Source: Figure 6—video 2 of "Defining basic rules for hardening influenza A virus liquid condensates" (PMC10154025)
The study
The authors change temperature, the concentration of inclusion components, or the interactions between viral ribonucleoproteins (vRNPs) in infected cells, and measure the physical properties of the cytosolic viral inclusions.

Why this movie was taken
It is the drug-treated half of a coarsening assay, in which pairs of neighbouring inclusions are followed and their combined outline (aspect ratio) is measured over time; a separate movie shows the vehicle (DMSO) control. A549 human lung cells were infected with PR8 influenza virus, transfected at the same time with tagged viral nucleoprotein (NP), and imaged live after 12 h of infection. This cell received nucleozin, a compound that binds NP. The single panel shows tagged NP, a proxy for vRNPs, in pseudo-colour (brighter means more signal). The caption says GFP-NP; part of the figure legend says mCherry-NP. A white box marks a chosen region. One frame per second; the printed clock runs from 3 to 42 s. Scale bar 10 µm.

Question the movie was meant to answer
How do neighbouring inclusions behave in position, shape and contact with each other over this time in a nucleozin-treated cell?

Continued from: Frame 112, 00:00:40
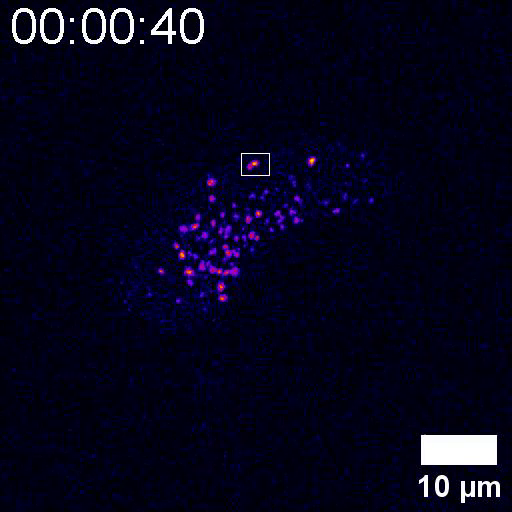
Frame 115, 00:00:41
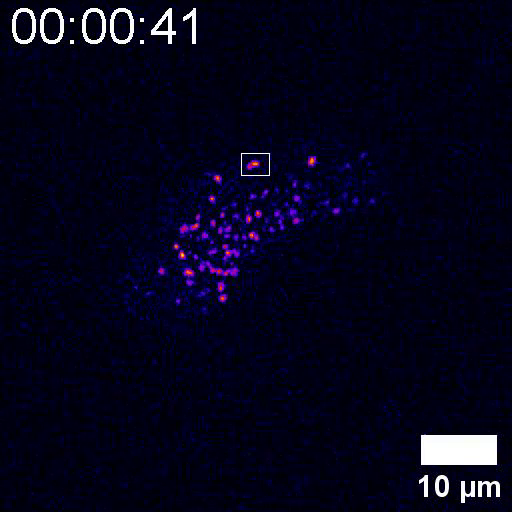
Movement continues in this nucleozin-treated cell without bringing inclusions together. The inclusion that made the large swings darts obliquely outward by about 1 µm in one second, its biggest step, while its neighbour stays still, widening their spacing from about 2.1 to 2.7 µm. It turns from broad to compact as it goes, which suggests rotation or focus change. An abrupt pull on one body after two quieter seconds fits intermittent motor activity on Rab11a membranes, or recoil on a tether, and takes it to about the farthest distance it reached before, at 23 s.

The boxed inclusions remain attached and elongated. The brighter lobe lies flatter against the dimmer one, so the straight rod of 40 s becomes a slightly bent outline, still about 1.8 µm long and twice as long as wide. The lobes have not drawn closer, which supports a flexing joint over vRNPs flowing together.

The flank pair stays about 1.4 µm apart, and the curved row keeps its separate beads. The dim flank patch brightens beside its neighbour, by about 40%, and both remain distinct.

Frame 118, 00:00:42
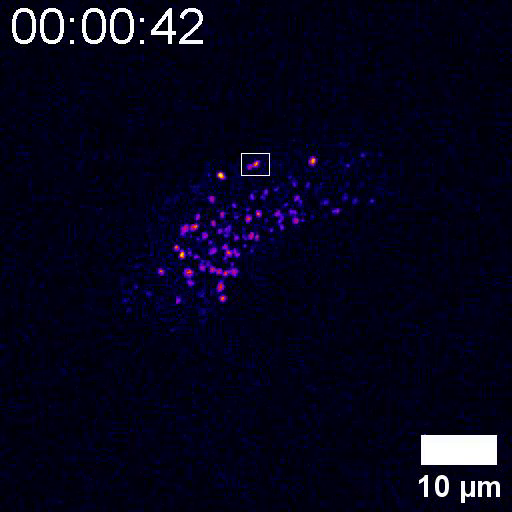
Over the 39 s recorded, the boxed inclusions never relax into one round body. In this last second their bent outline opens into two clear lobes, with peaks about 1 µm apart in an outline about 1.8 µm long and nearly three times as long as wide. That is close to the aspect ratio at 5–9 s, so the half-compacted phase around 23–34 s was reversible and not coalescence. A joint that folds and unfolds but passes little material fits nucleozin-strengthened vRNP contacts. Shared Rab11a membrane remains possible. In the companion DMSO movie a touching pair becomes one nearly round body within about four seconds, which makes a drug effect plausible, though that is one pair in one cell.

The inclusion that made the large swings takes a second outward step, about 0.6 µm, and brightens. It ends roughly 3.3 µm from its nearly still neighbour, its farthest yet. Two steps in a similar direction suggest a motor pull, though earlier runs reversed.

The flank pair closes slightly to about 1.2 µm, so its separation was partly reversible, and the brightened flank patch now nearly touches its neighbour without merging. The curved row stays beaded, and the pair that parted by 31 s remains about 1.5 µm apart.

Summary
Late in influenza infection, vRNPs exported from the nucleus collect, with Rab11a membranes, into cytosolic inclusions that other work shows behave like liquids, fusing and dividing (PMC6456594). Nucleozin links NP molecules, so it should stiffen vRNP–vRNP contacts and slow flow between inclusions. Here tagged NP stays in dozens of small inclusions from 3 to 42 s, and no fusion followed by lasting rounding is seen. The boxed inclusions part and bridge again by 8 s, then compact partway: their joint aspect ratio falls from about 3.3 at 5 s to 2.3 at 14 s and 1.6–1.8 through most of 20–34 s. They bend while compact, then stretch out, and at 42 s two lobes lie about 1 µm apart with an aspect ratio near 2.9. Elsewhere, a pair appears to meet at 24 s and has parted by 31 s, while a curved row stays beaded. Most inclusions move little, but one bright inclusion runs back and forth, approaching its still neighbour to 1.4 µm at 35 s and ending about 3.3 µm away. Inclusions thus move and touch without lasting merger.

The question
Neighbouring inclusions mostly hold their places, touch or part, and keep separate identities. The boxed outline shortens from about 2.3 µm (5 s) to 1.8 µm (14 s) and 1.2 µm (23 s), then returns to 1.8–1.9 µm (37–42 s), so its compaction is partial and reversible. Another pair shows that contact can end (24 to 31 s). The movie answers the descriptive question partly: failure to round is clear, but lobes near the optical limit, tilt, focus changes and 39 s of a single plane leave true contact and slow fusion uncertain. In the companion DMSO movie, a touching pair drops to an aspect ratio of about 1.4 within a second and 1.2 within four, and stays compact. That contrast supports a nucleozin effect, but it is one pair in each cell; the cause needs more pairs and cells.

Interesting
1. One bright inclusion moves up to about 1 µm in a second, and 2 µm net, while its neighbour barely moves. Its path keeps nearly to one line, spreading about 0.6 µm along it and under 0.2 µm across. A microtubule or ER tubule could be the track; inclusions elsewhere slide on ER (PMC10695400). The linear path is fairly certain; its cause is not. Faster imaging with Rab11a, ER and microtubule markers, plus nocodazole, would test it.

2. The boxed lobes close to about 0.4 µm apart by 22 s, then open to 0.9–1 µm by 37–42 s, with little change in total tagged NP. The joint may be a hinge of adhering vRNPs or shared membrane that folds, or vRNPs may mix in part and be pulled apart again. The reversal is clear; the mechanism is not, because turning in depth can mimic folding. Photobleaching one lobe would test exchange; volumetric super-resolution or correlative electron microscopy would show the joint.

3. The curved row keeps its arc from 3 to 42 s although its beads shift and sometimes blend. The inclusions may be lined up on a common scaffold, such as ER. Persistence is clear; the scaffold is a guess. Co-imaging ER and Rab11a, then disrupting either, would test it.

